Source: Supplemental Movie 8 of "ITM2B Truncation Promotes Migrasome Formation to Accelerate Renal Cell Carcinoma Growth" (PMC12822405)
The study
The authors express tagged full-length, mutant or truncated ITM2B in renal carcinoma cells and ask where the protein goes and whether it affects migrasomes, vesicular organelles that form on the retraction fibers trailing behind migrating cells.

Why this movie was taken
It accompanies Figure S4B, part of time-lapse imaging of ITM2B(1-115), the N-terminal fragment, on retraction fibers. The cells are most likely 786-O (human renal carcinoma) expressing GFP-ITM2B(1-115); the line and exact construct are inferred from the text, as the movie has no detailed caption. Single panel, one channel: green is the GFP-tagged protein. Live cells were seeded on fibronectin-coated glass; the field shows thin fibers and brighter rounded or dot-like GFP structures. The printed clock runs from 00:00 to 01:49, probably minutes:seconds, but units are not printed. No scale bar is visible in the frames supplied.

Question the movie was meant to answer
What happens over time to the GFP-positive structures on and around the retraction fibers?

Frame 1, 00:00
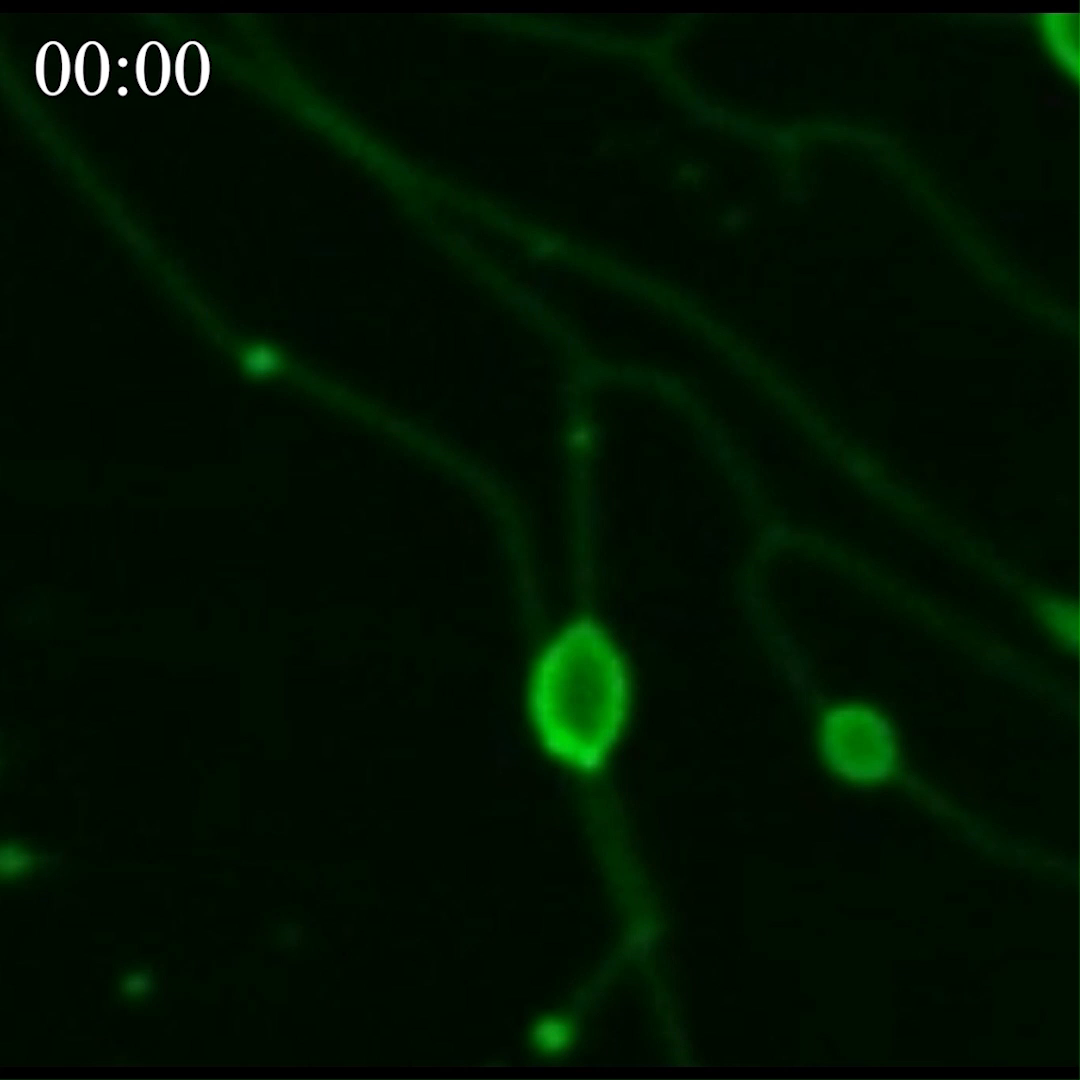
Migrating cells leave retraction fibers behind them, thin membrane tubes anchored to the fibronectin, and on these fibers migrasomes can swell into large vesicles. From other work, migrasome growth depends on adhesion sites and on tetraspanin- and cholesterol-rich membrane domains that stiffen and stabilise the swelling; mature migrasomes can later detach or rupture and release their contents. ITM2B is a single-pass type II membrane protein. Its 1-115 fragment should keep the cytosolic tail and membrane anchor but lack most of the extracellular part, so the experiment asks where this piece goes and how the structures carrying it behave.

At the start, a branched fiber network carries the fragment weakly, while the swellings on it are much brighter. The largest has a bright rim and dimmer interior, as expected for protein in the membrane of a vesicle. Its lemon shape, drawn out where fibers join, suggests that they are continuous with it and pulling on it. A smaller, rounder body also sits on a fiber, and small puncta along fibers may be early migrasomes or local membrane thickenings. Part of the brightness could simply reflect more membrane per spot, so enrichment is not proven, and without a second marker their migrasome identity is probable rather than certain.

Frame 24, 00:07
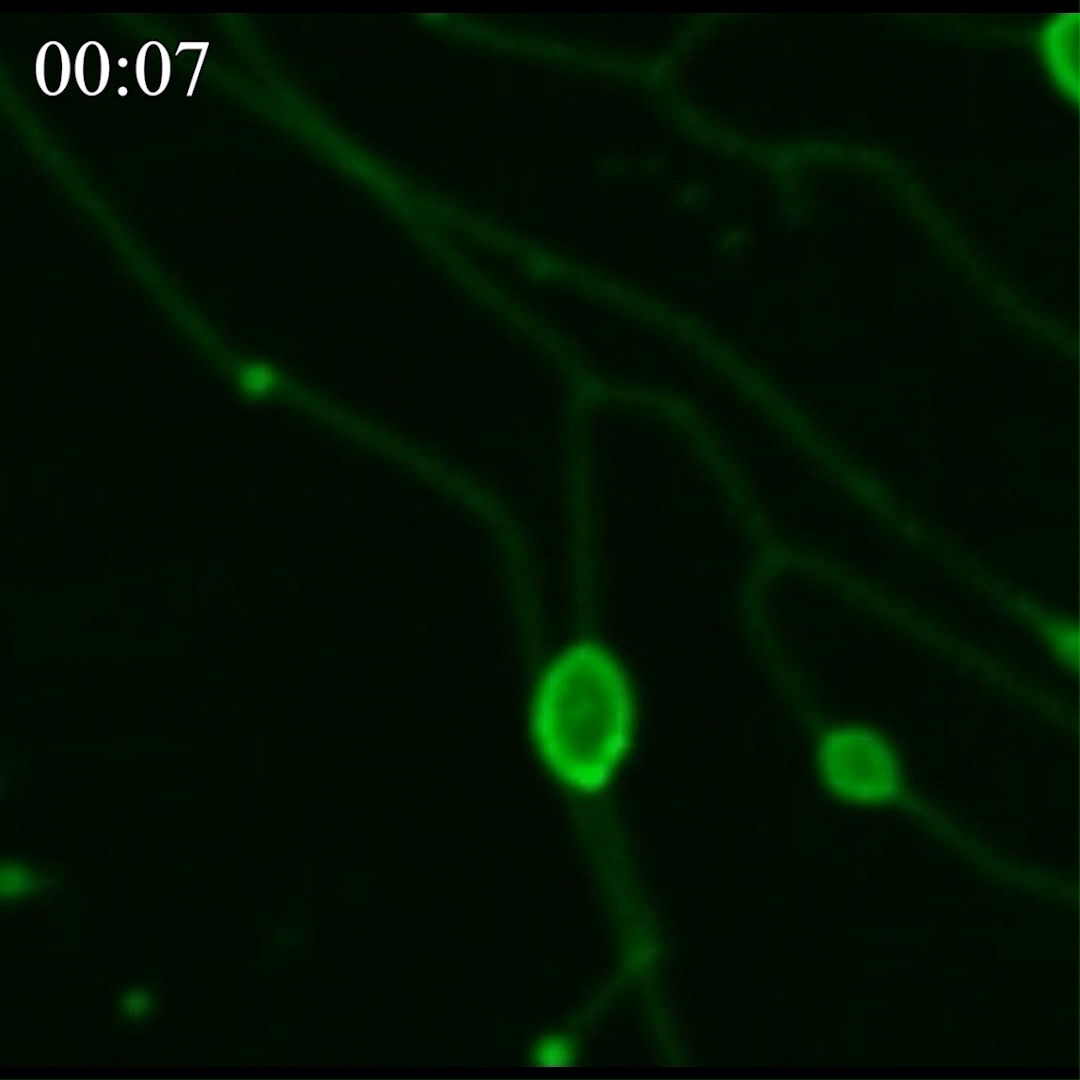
The fiber network stays anchored, but membrane-associated material is moving within it. A small swelling on the fiber above the large vesicle jitters back and forth by about a tenth of the vesicle's length until 00:03, jumps toward the vesicle by nearly half that length at 00:04, stays near there for one more image, and is gone by 00:06. In other cells, small puncta on retraction fibers move along them and coalesce into swellings (PMC9950420). This one may have merged with the vesicle, but when last seen it still had about two-thirds of a vesicle length to go and arrival is not captured, so fading or loss of focus remains possible. The puncta on the neighbouring fibers stay put, so mobility differs between swellings, perhaps because some are held by adhesions.

Bright patches of the ITM2B fragment also change place around the large vesicle's rim, sitting at the base, then along the sides, near the top, and at the base again. This suggests mobile membrane domains or small vesicles travelling against the membrane, though one channel cannot distinguish them. The large vesicle keeps its size and fiber connections, with no sign of rupture or detachment; the shared shift of the field is drift, not migration.

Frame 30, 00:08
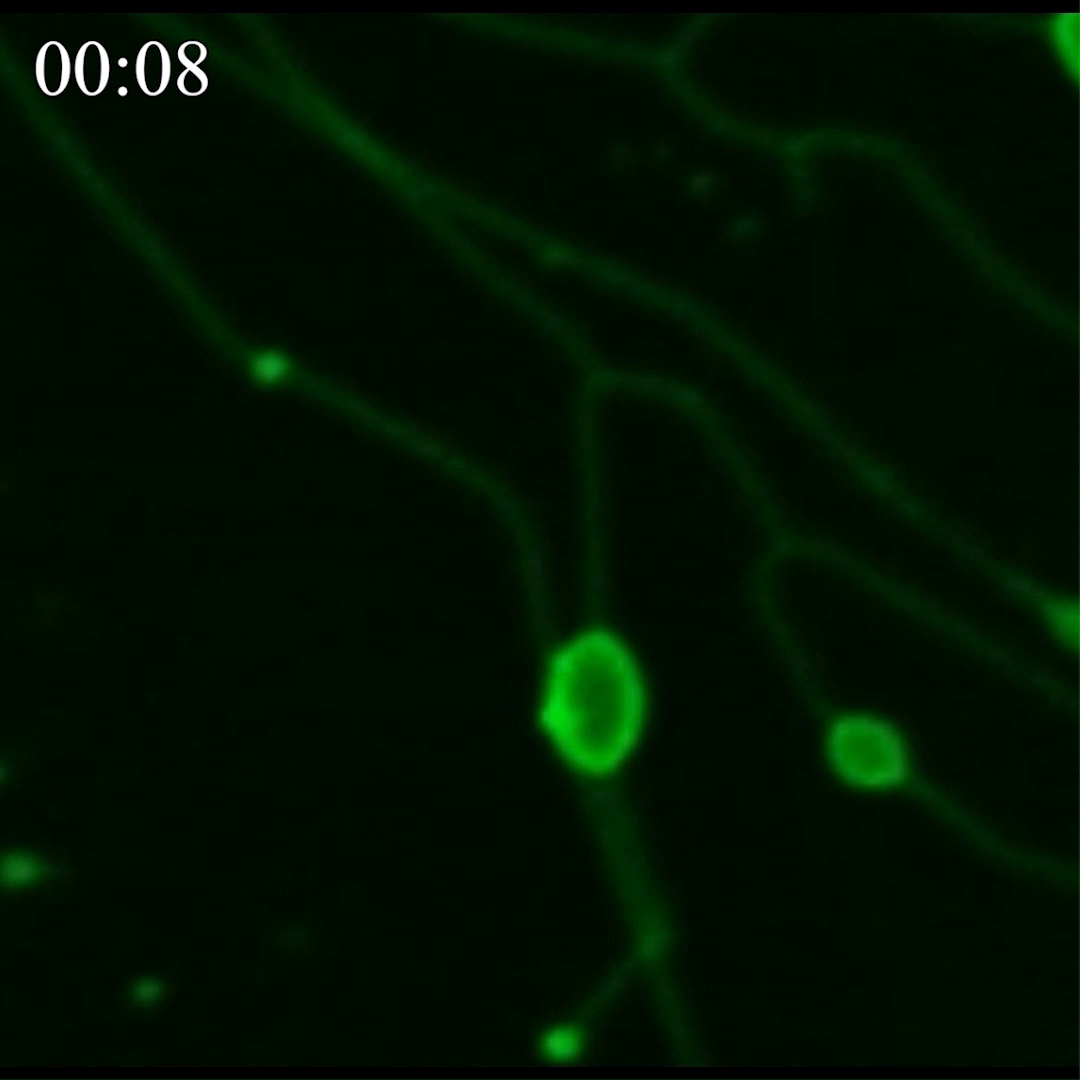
The bright ITM2B(1-115) material on the large vesicle rearranges again while the vesicle itself stays stable. At 00:07 the signal is concentrated at the base and lower flank. The base then evens out as the opposite side thickens and brightens, and by 00:08 this has narrowed to a compact knob that bulges slightly beyond the vesicle's outline. A flat membrane domain would not obviously change the outline, so the knob modestly favours a small vesicle or bud pressed against the membrane, although a domain that curves outward could look similar. The patch's path from base to side is not resolved, so these could be two different bodies.

The vesicle keeps its size and fiber attachments, so the bulge does not signal rupture or release. The smaller body on the neighbouring fiber now shows a clearer rim around a dimmer centre, which fits a hollow vesicle, though a slight focus change could also reveal this. The fiber punctum still holds its place relative to the network, consistent with anchorage.

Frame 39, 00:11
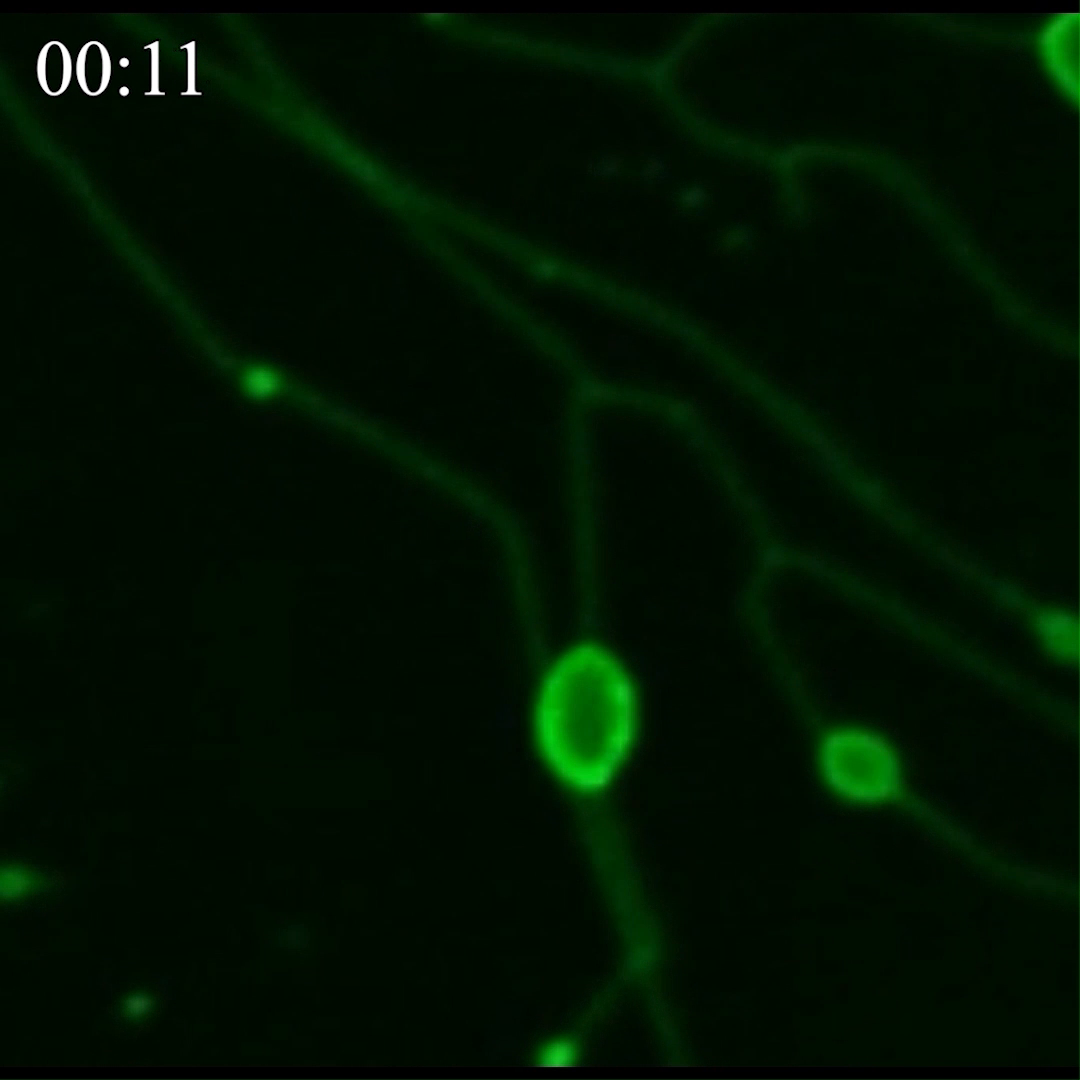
The bulge on the large vesicle proves transient: the membrane carrying ITM2B(1-115) smooths back to an even rim while the vesicle stays intact. The knob holds on the flank through about 00:09–00:10, when a second bright spot appears at the pole where the upper fiber joins. No punctum is seen travelling down that fiber beforehand, so this spot more likely came from material already at the vesicle, although a fast arrival could be missed. By late 00:10 the lower knob is gone and a broader bulge remains higher on the same flank, either the same body moved up or a neighbouring one left behind. By the end of 00:11 that has gone too, leaving a nearly symmetric rim with only faint beading.

No separate body appears outside the vesicle, so release is not supported. The knob may have flattened or fused into the membrane, or slid out of the focal plane. The vesicle's size and fiber attachments, the smaller vesicle and the fiber punctum are essentially unchanged.

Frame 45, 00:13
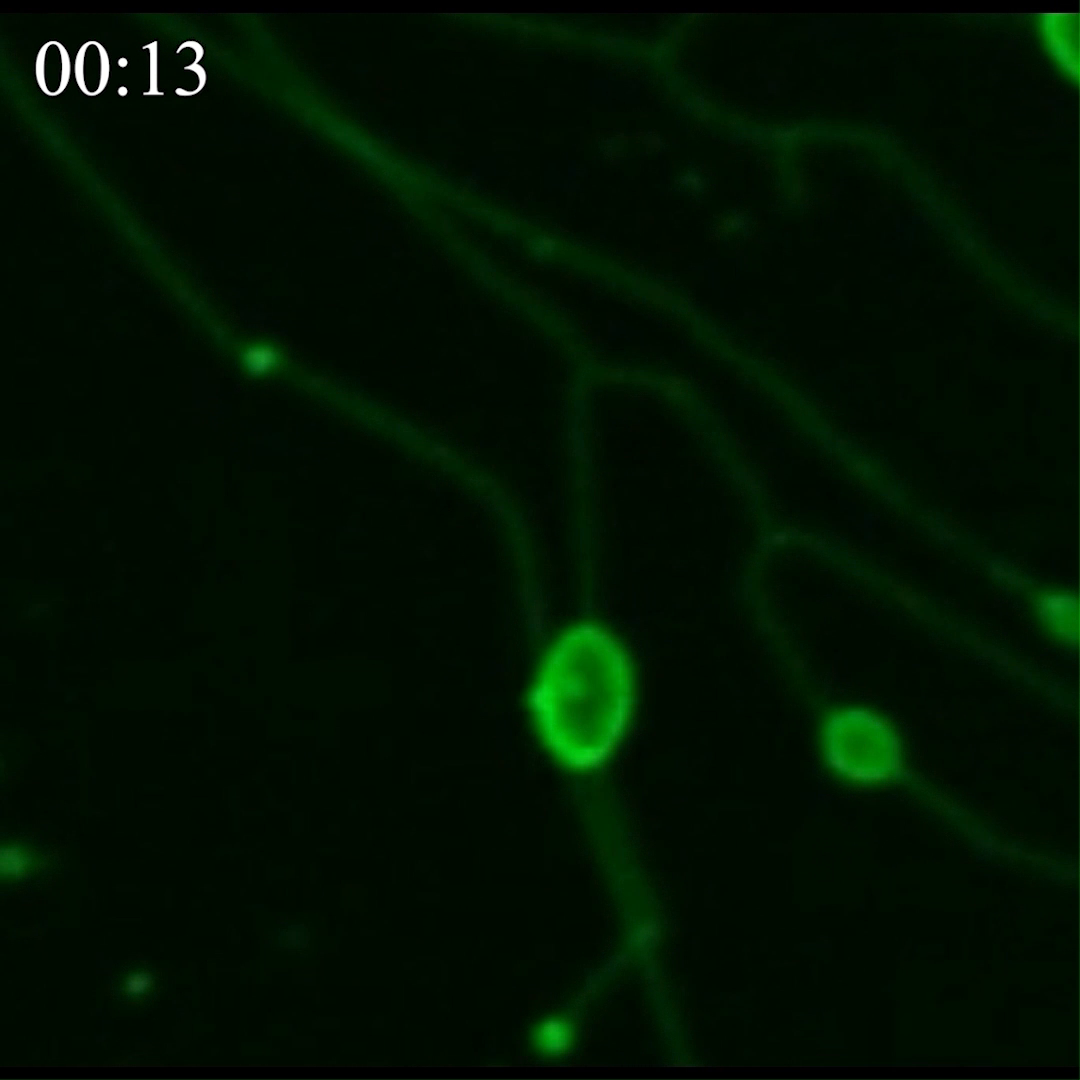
The large vesicle's smooth rim did not last: membrane carrying ITM2B(1-115) is bunching up again, at new sites. By 00:12, bright thickenings appear on the shoulder near the left-hand fiber and on the opposite flank. By 00:13 both have gone; a small knob protrudes from the left flank, and a separate bright spot lies within the dimmer interior. The shoulder thickening may have slid down to become the knob, but the path is not resolved.

The interior spot could be a small vesicle inside the lumen, as described in some migrasomes, or a patch on the upper or lower membrane seen in projection. The second option would also explain how earlier bumps left the rim without being released. Because the image seems to renew only about once per second, pauses that brief, including those noted earlier, may not be real.

The vesicle keeps its size and fiber attachments, so this remains local remodelling, without rupture or visible shedding. The smaller vesicle and fiber puncta hold their places within the drifting network.

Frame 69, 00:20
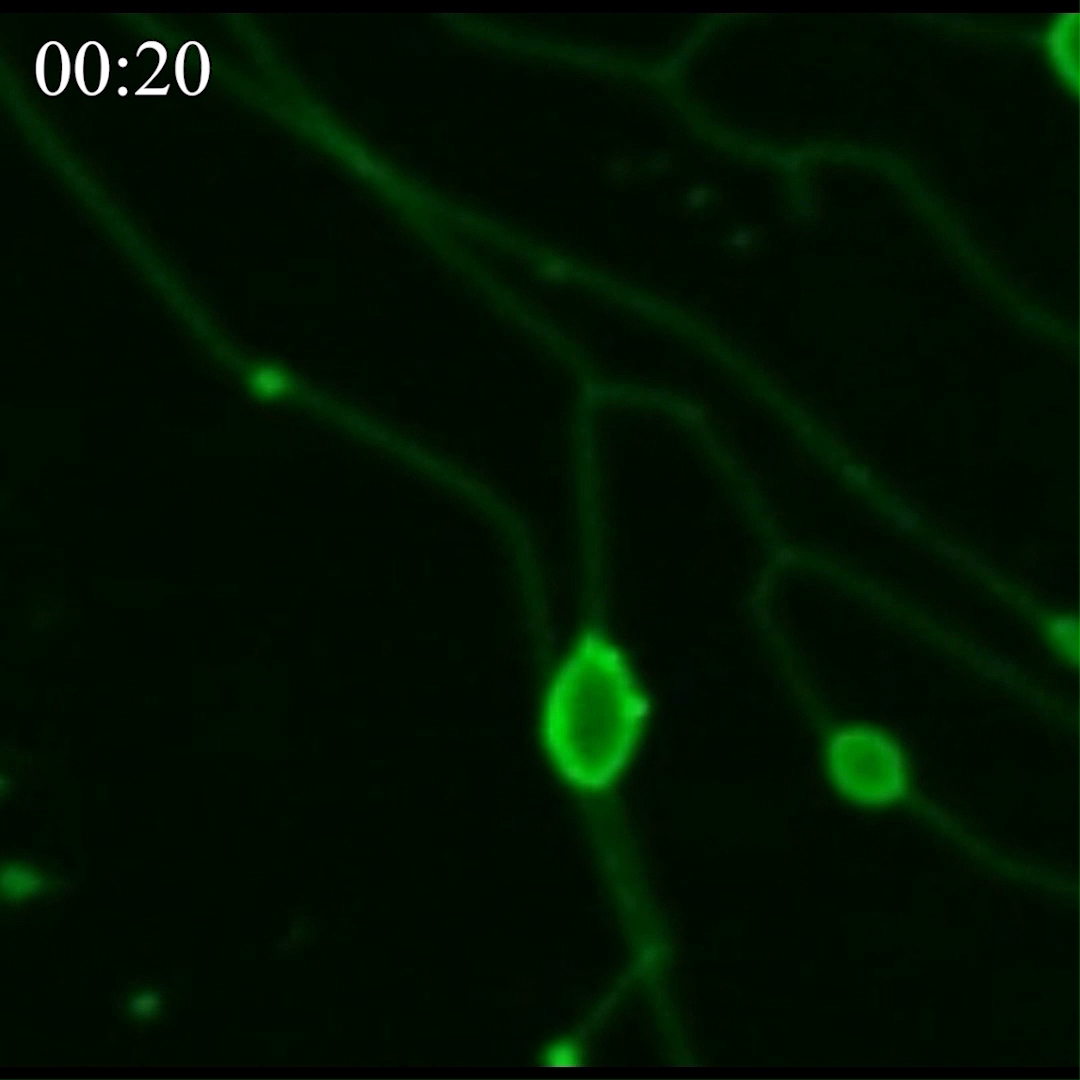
Membrane carrying ITM2B(1-115) keeps reorganising on the large vesicle, with no consistent direction. Thickenings lie along the left shoulder and flank at 00:14. By 00:15 a bright spot lies inside near the left flank while a small knob sits on the opposite shoulder. A bulge low on the left flank at 00:17 gives way to a nearly smooth rim at 00:18, thickened inward on the lower right. Both shoulders are bright at 00:19, and by 00:20 a compact knob protrudes from the right flank.

This irregular pattern fits several small vesicles or curved domains wandering over or beneath the membrane, probably by diffusion, better than one body circulating steadily. The smaller vesicle stays smooth throughout, so whole-field focus changes alone are an unlikely cause.

Material in the fibers starts to move too. A faint swelling far along the long neighbouring fiber, still until 00:15, jumps at 00:16 by about a third of the large vesicle's length toward the brighter fixed punctum on that fiber, and is back near its start by 00:18. Something probably let go of it, such as a weak adhesion, though its release site is not marked.

By 00:20 the large vesicle's pole at the upper fiber is brighter and more pointed, perhaps from material gathered at the neck or a slight pull by the fiber. The vesicle remains attached, without visible release or rupture.

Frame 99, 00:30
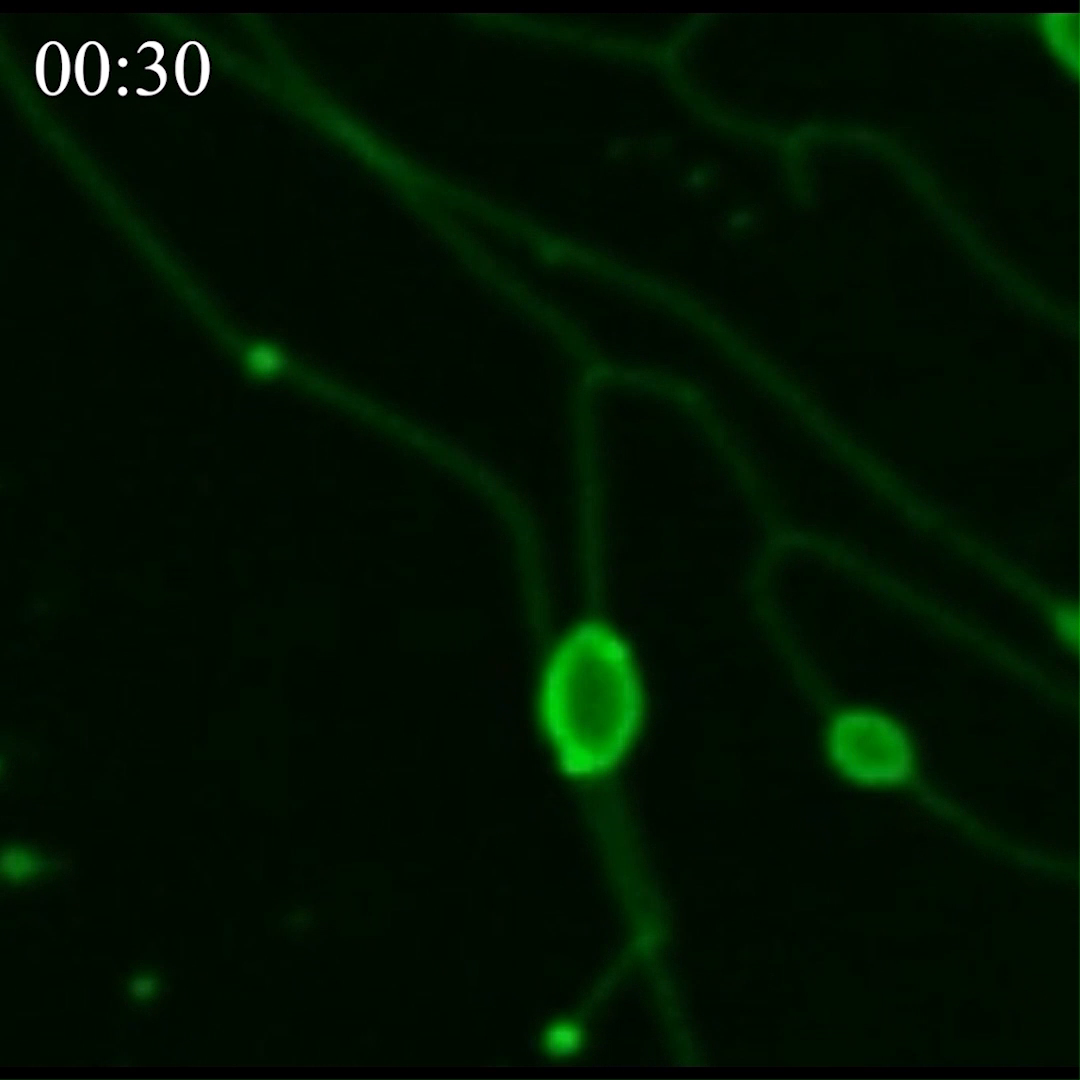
The large vesicle keeps shuffling a few bodies or curved domains carrying ITM2B(1-115), and they revisit the same sites instead of accumulating or leaving. A knob sits on the left flank at 00:22 and remains on that side at 00:23, when a bright spot also marks the opposite shoulder. At 00:25 a spot lies just inside the upper pole. At 00:26 a pointed pole and right-flank knob recur almost as at 00:20. At 00:30 a bright knob sits low on the left and another spot on the right shoulder. Often two bright sites coexist, so more than one mobile body is probable, though their identities cannot be followed between frames.

The pole rounds off, points again and rounds off once more, which argues against the sustained fiber pull I suggested and favours material transiently occupying the neck. The vesicle's attachments persist, without visible shedding. The smaller vesicle stays free of knobs, so the remodelling probably depends on what each vesicle contains.

On the long neighbouring fiber, the mobile swelling drifts away from the fixed punctum between 00:21 and 00:26 and, after one brief reappearance closer in at 00:29, lies about half a large-vesicle length beyond its starting place by 00:30. The fixed punctum does not move, so the swelling travels within the tube and is not carried by the network.

